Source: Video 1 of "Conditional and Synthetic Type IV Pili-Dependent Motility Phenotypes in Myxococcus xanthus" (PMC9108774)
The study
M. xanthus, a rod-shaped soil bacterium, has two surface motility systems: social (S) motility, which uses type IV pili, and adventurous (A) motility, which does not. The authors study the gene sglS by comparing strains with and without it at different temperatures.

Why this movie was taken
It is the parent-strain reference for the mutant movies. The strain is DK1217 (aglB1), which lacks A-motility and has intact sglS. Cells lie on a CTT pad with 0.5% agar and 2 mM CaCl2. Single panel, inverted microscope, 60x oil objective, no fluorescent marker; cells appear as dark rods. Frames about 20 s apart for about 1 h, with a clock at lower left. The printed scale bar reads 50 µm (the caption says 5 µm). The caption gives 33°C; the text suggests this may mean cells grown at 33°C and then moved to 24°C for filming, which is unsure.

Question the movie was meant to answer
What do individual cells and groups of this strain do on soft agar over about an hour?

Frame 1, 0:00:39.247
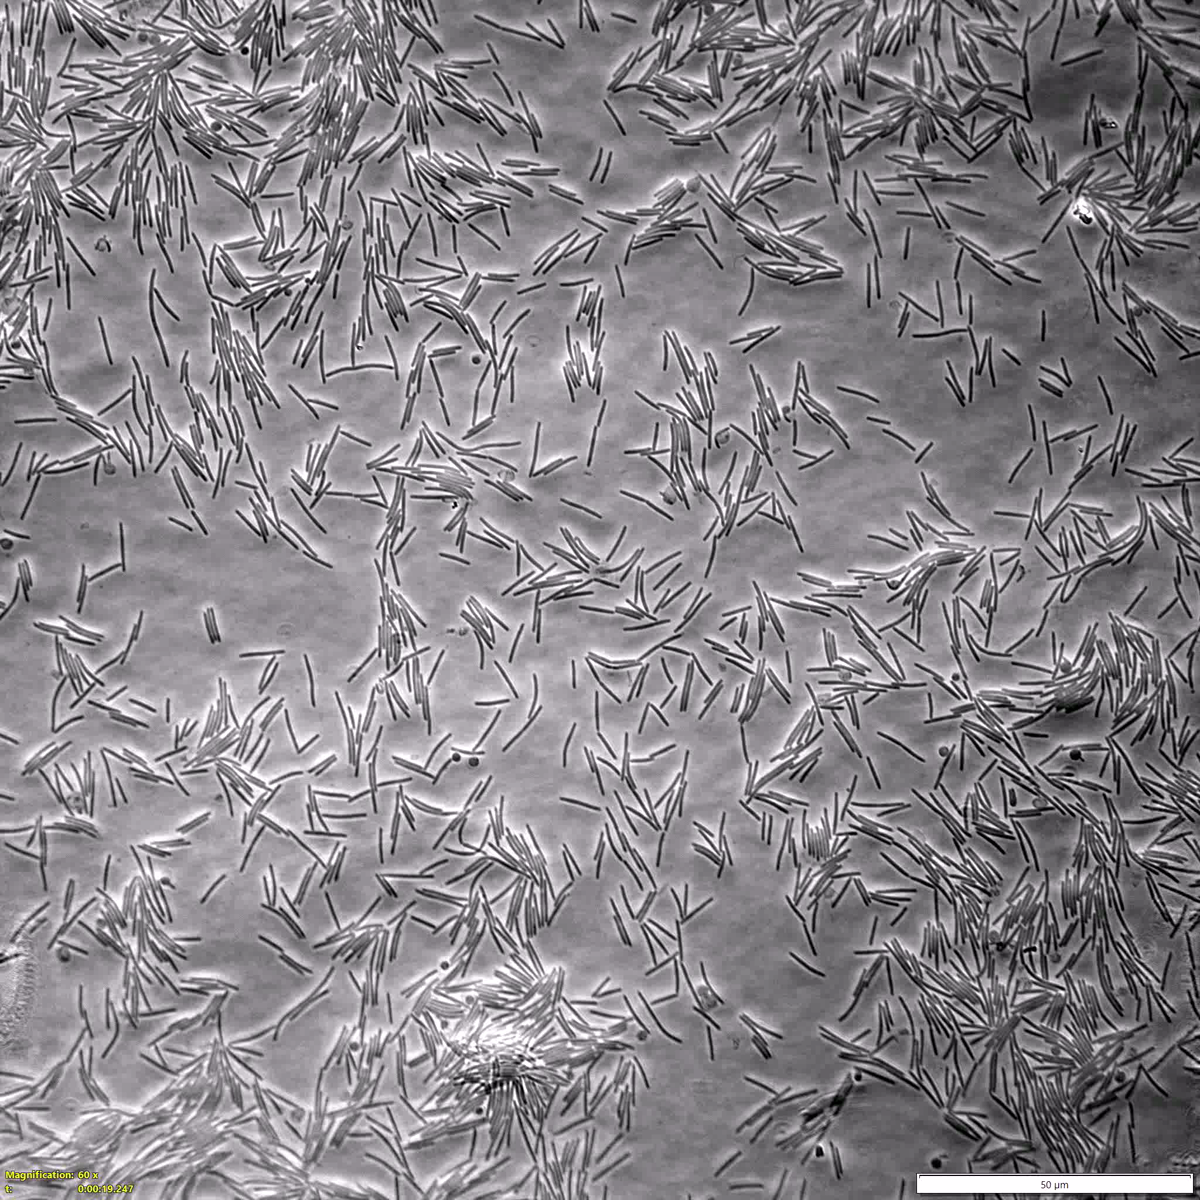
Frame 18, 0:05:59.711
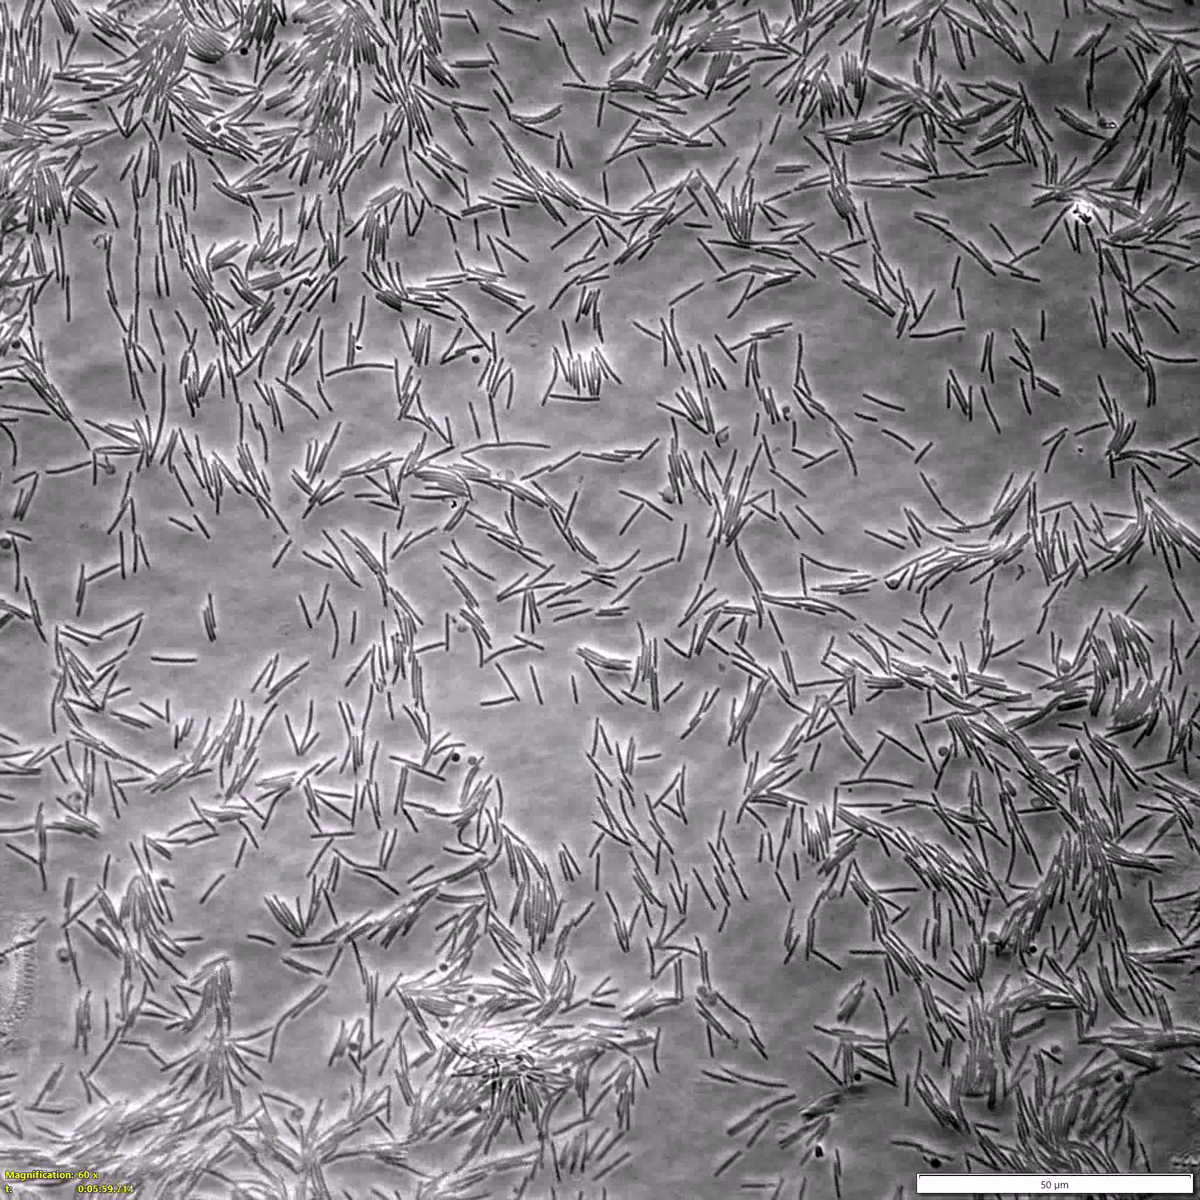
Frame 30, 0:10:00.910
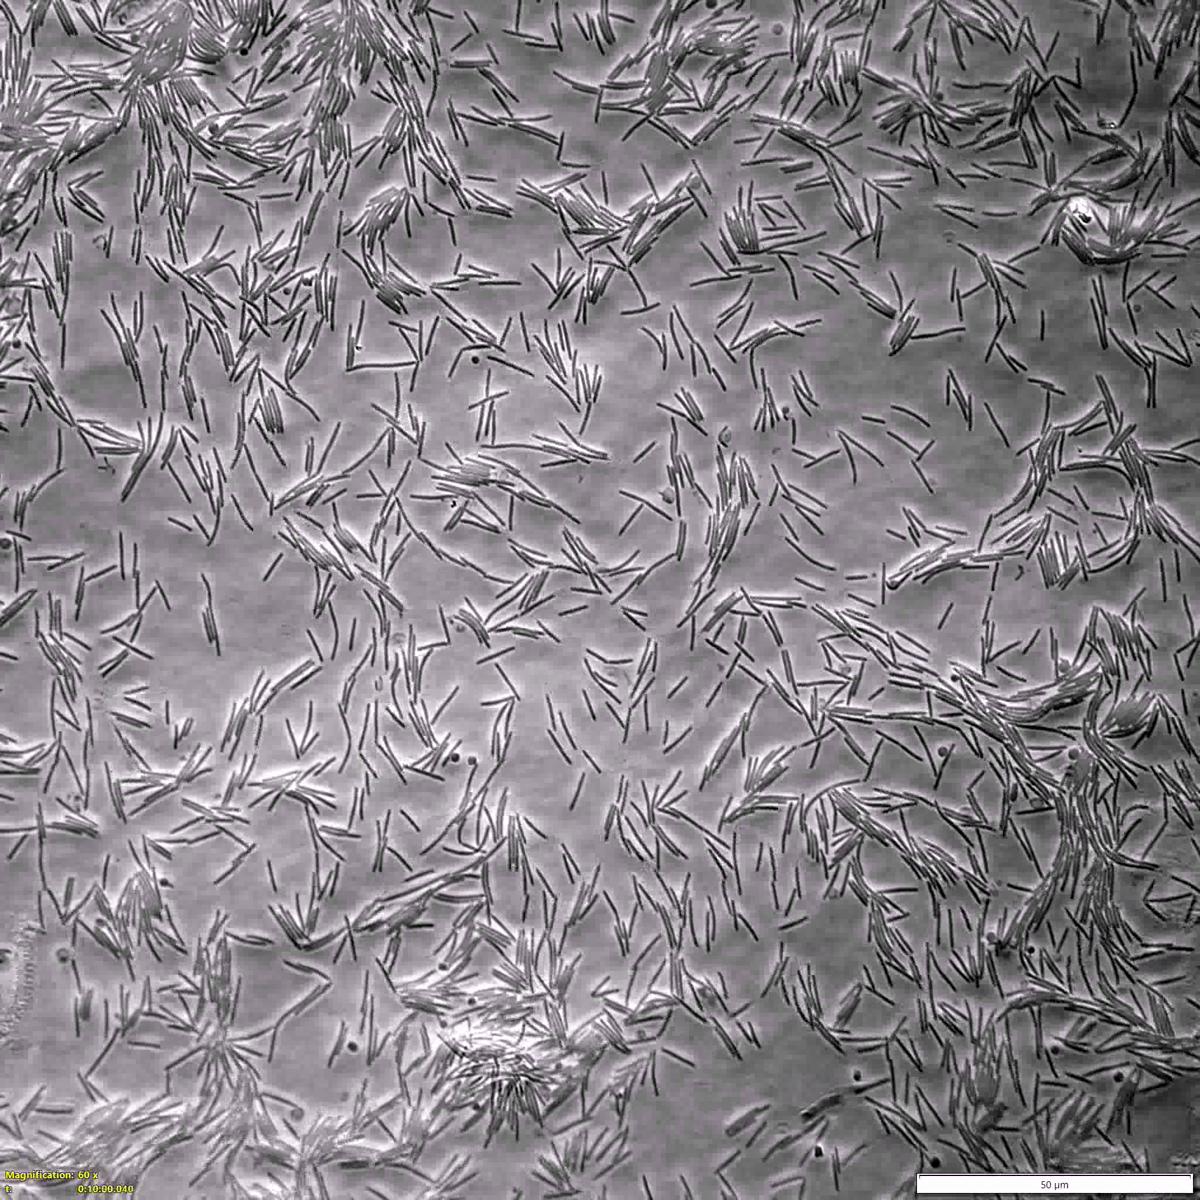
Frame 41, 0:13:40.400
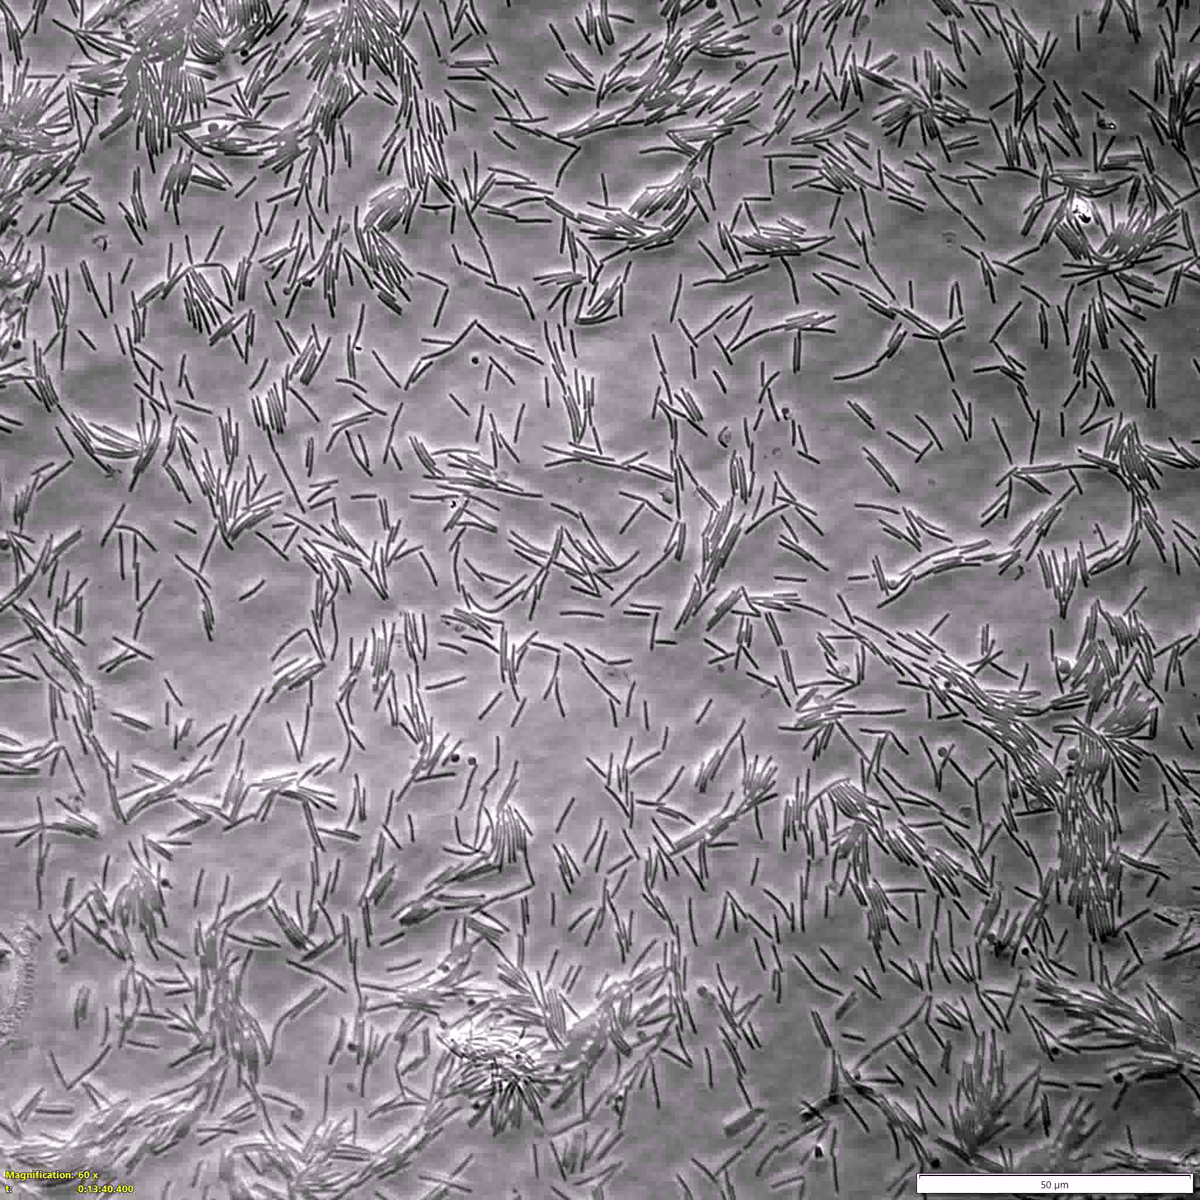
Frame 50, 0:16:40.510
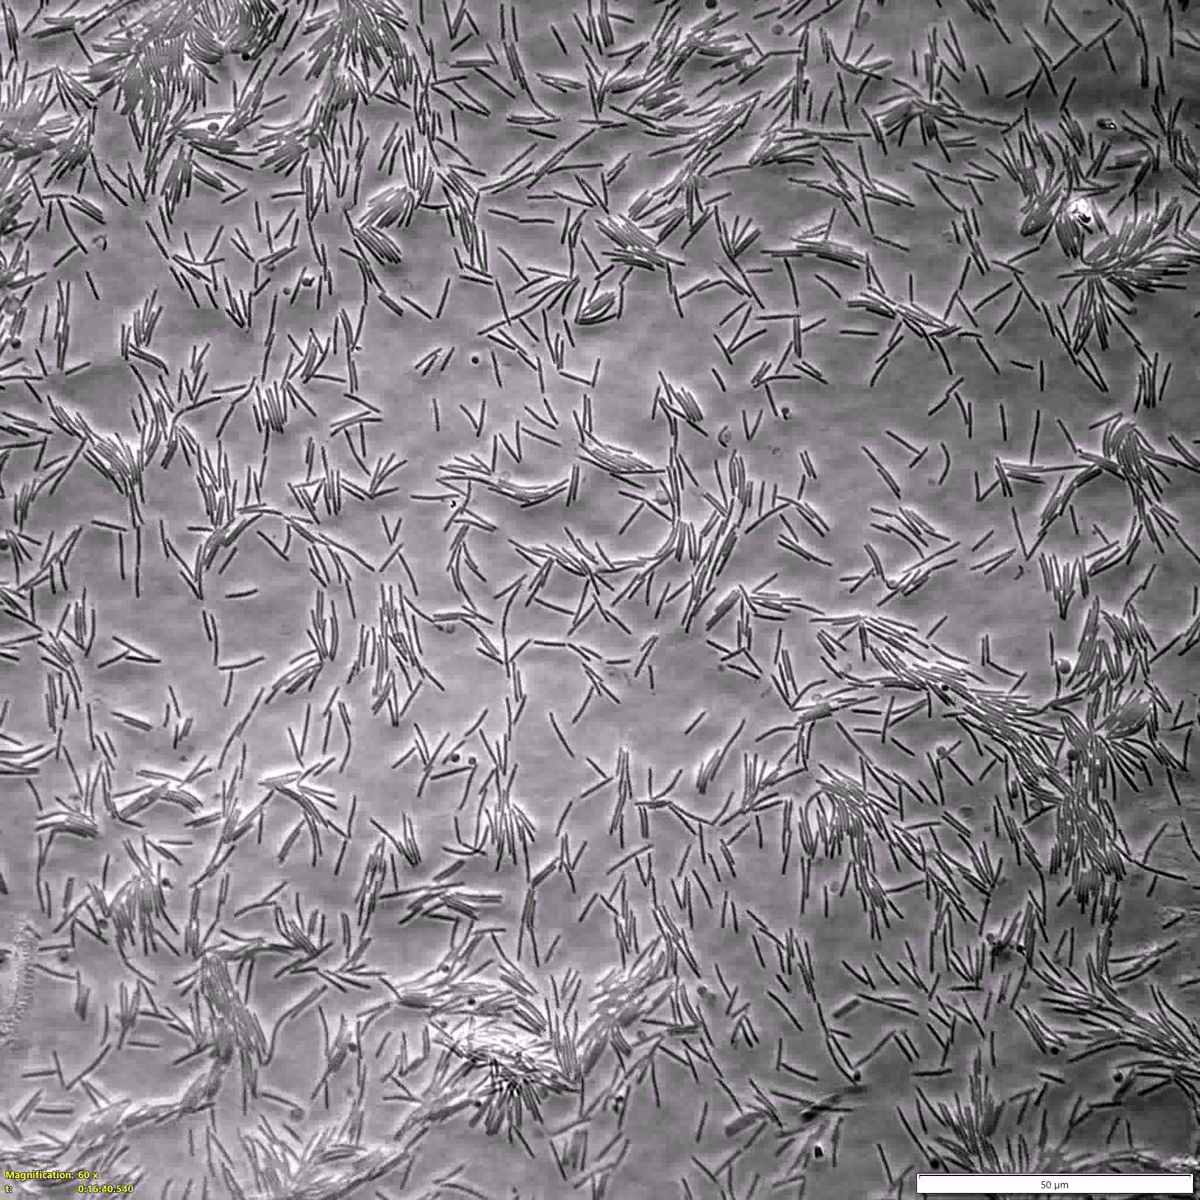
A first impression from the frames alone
Rods touching no neighbour move at least as often as grouped rods in a strain lacking A-motility. Seen: the notes' counts give about 40% of separated rods moving within a minute early and 85% late, against 35–40% and 70% of rods beside neighbours. Established: on agar, S-motility is generally described as needing cells close together, and A-motility is disabled here by aglB1. Inference: pili several micrometres long may still reach neighbours, exopolysaccharide left on the soft pad may serve as anchor, or the wet 0.5% agar may permit truly solitary pilus-driven movement. Residual A-motility or passive displacement by a passing cell would also need exclusion. The late excess among separated rods suggests that contact may restrain as much as it helps.

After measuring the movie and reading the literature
Bacteria a few micrometres apart keep moving
In this soil bacterium, which was thought to need close company to crawl with its pili, rods not touching any neighbour move about as readily as rods beside one in this one movie, but 99% of them still lie within one cell length of another cell, a distance the literature already allows.

Two tests that would settle the meaning are missing: a pilA or EPS-minus derivative, and rods more than 10 µm from any other. What follows is limited by that.

Myxococcus xanthus moves by two systems. The strain filmed here lacks A-motility, so movement should come from type IV pili, a mode usually called social. The first reader noticed that rods touching no neighbour move at least as often as rods in company.

That separated rods move is real. Of 1816 linked 20 s steps by rods more than 2 µm from any cell, 735 exceeded 0.6 µm, along the rod's own axis and at a median 5.5 µm/min, in a steady field. With the same kind of tracking, 0 of 158 moved in ΔsglS at 33°C (Video 2). Pili are thus the likely motor, by inference.

That they move at least as often is not established. By the pose test separated rods go from 23% (n=139) in the first quarter to 71% (n=150) in the last, near rods from 26% to 57%. Only the last quarter is clear of zero, +14 points [4,22], and it shrinks to +3 [-7,11] with a looser cut-off. With tracking, separated rods lead, but more than half of the near rods late in the movie could not be followed, and the bounds overlap. In the other motile movies separated rods moved less than near ones: 72 v 81%, 79 v 85%, 27 v 46%, the second difference not significant. Contact does not restrain movement as a rule.

The meaning is limited by geometry. In 99% of linked separated steps a neighbour was closer than the rod's own length; only 8 of 580 clean moving steps were farther, none beyond 7.6 µm. PMC4928896 already says that S-motile cells move within a cell length of a neighbour, and PMC3016331 calls a cell isolated only beyond about that distance. A 2 µm gap is not isolation.

Some results lean the other way. Movement went to the pole with the nearer cell in 285 of 580 cases, no better than chance, and 10 of 13 rods beyond 5 µm moved in Videos 1, 3 and 4, though 0 of 17 did in Video 7. These leave room for anchoring on the pad or on shed exopolysaccharide.

The source paper says nearly all parent cells move and tracks 20 isolated cells per strain; its figures opened here do not plot neighbour distance. The same lab later tracked 100 individual cells of this strain on the same kind of pad, with a still pilT control (PMC13584747). The finding is ordinary in meaning; a very sparse film is the useful next test.

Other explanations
(1) Residual A-motility, under 5%. For: aglB1 is a point allele (F36→I); Video 2's first half is not entirely still (6–12% by pose beyond 2 µm). Against: 0 of 158 linked separated steps moved in Video 2, 0 of 36 in Video 6; ΔsglS leaves A-motility intact in DK1622; pilT mutants of an A-minus background did not move on the same type of pad.
(2) Drift, flow, passing cells, under 3%. Steps are axial (1.84 v 0.14 µm), shifts tiny, Video 2 still; rods had to remain >1 µm from others after the step.
(3) Truly solitary pilus movement anchored on agar or shed EPS, about 15%, not excluded. For: PMC3016331 reports EPS shed as anchor; no steering; 10 of 13 rods beyond 5 µm moved in Videos 1, 3, 4. Against: none of 17 beyond 5 µm moved in Video 7, an sglT mutant with weaker movement; 5 µm is still within a cell length.
(4) Contact restrains movement, under 10% as a rule. For: Video 1 last quarter +0.14; linked fractions higher for separated rods in all four quarters (0.25 v 0.17 to 0.49 v 0.34). Against: loss of linking is far higher near neighbours; cut-off dependence; reversed in Videos 3, 7 and, not significantly, 4.
(5) Scoring bias beside neighbours contributes to the late excess: likely. It acts both ways, so I cannot give its size.

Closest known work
PMC13584747 (opened in passages; same lab, DK1217, 0.5% agar, 2 mM CaCl2, 60x): 100 individual cells tracked, nearly all moving, pilT none, pilU about 10%. Same movement; no neighbour-distance analysis in the passages read. PMC4928896 (opened): S-motile cells move only within a cell length of a neighbour, isolated cells do not translocate; this covers 99% of the separated steps here. PMC3016331 (opened): isolated = more than about one cell length; isolated A-minus cells do not move on 0.3% MOPS agar but do on polystyrene in methylcellulose; shed EPS as anchor. PMC4731782 (opened): isolated A-minus S-plus cells not motile on agar, motile in methylcellulose. Left as new: only a number, roughly equal movement at 2–5 µm and at <1 µm on 0.5% agar in one movie.

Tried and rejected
Contact-restrains claim: three cut-offs, three other motile movies, and a second method; not general. Tracking comparison of near and separated rods: unusable as a ranking because 46–55% of near rods were unlinked against 18–34%. First mask kept faint compression blobs; replaced by a cleaned mask. Two scripts timed out without output and were rerun in pieces. Steering to the nearer cell: none found, not decisive. Distance beyond 5 µm: too few rods. Rod length differs little (6.0–6.4 v 5.8–6.0 µm).

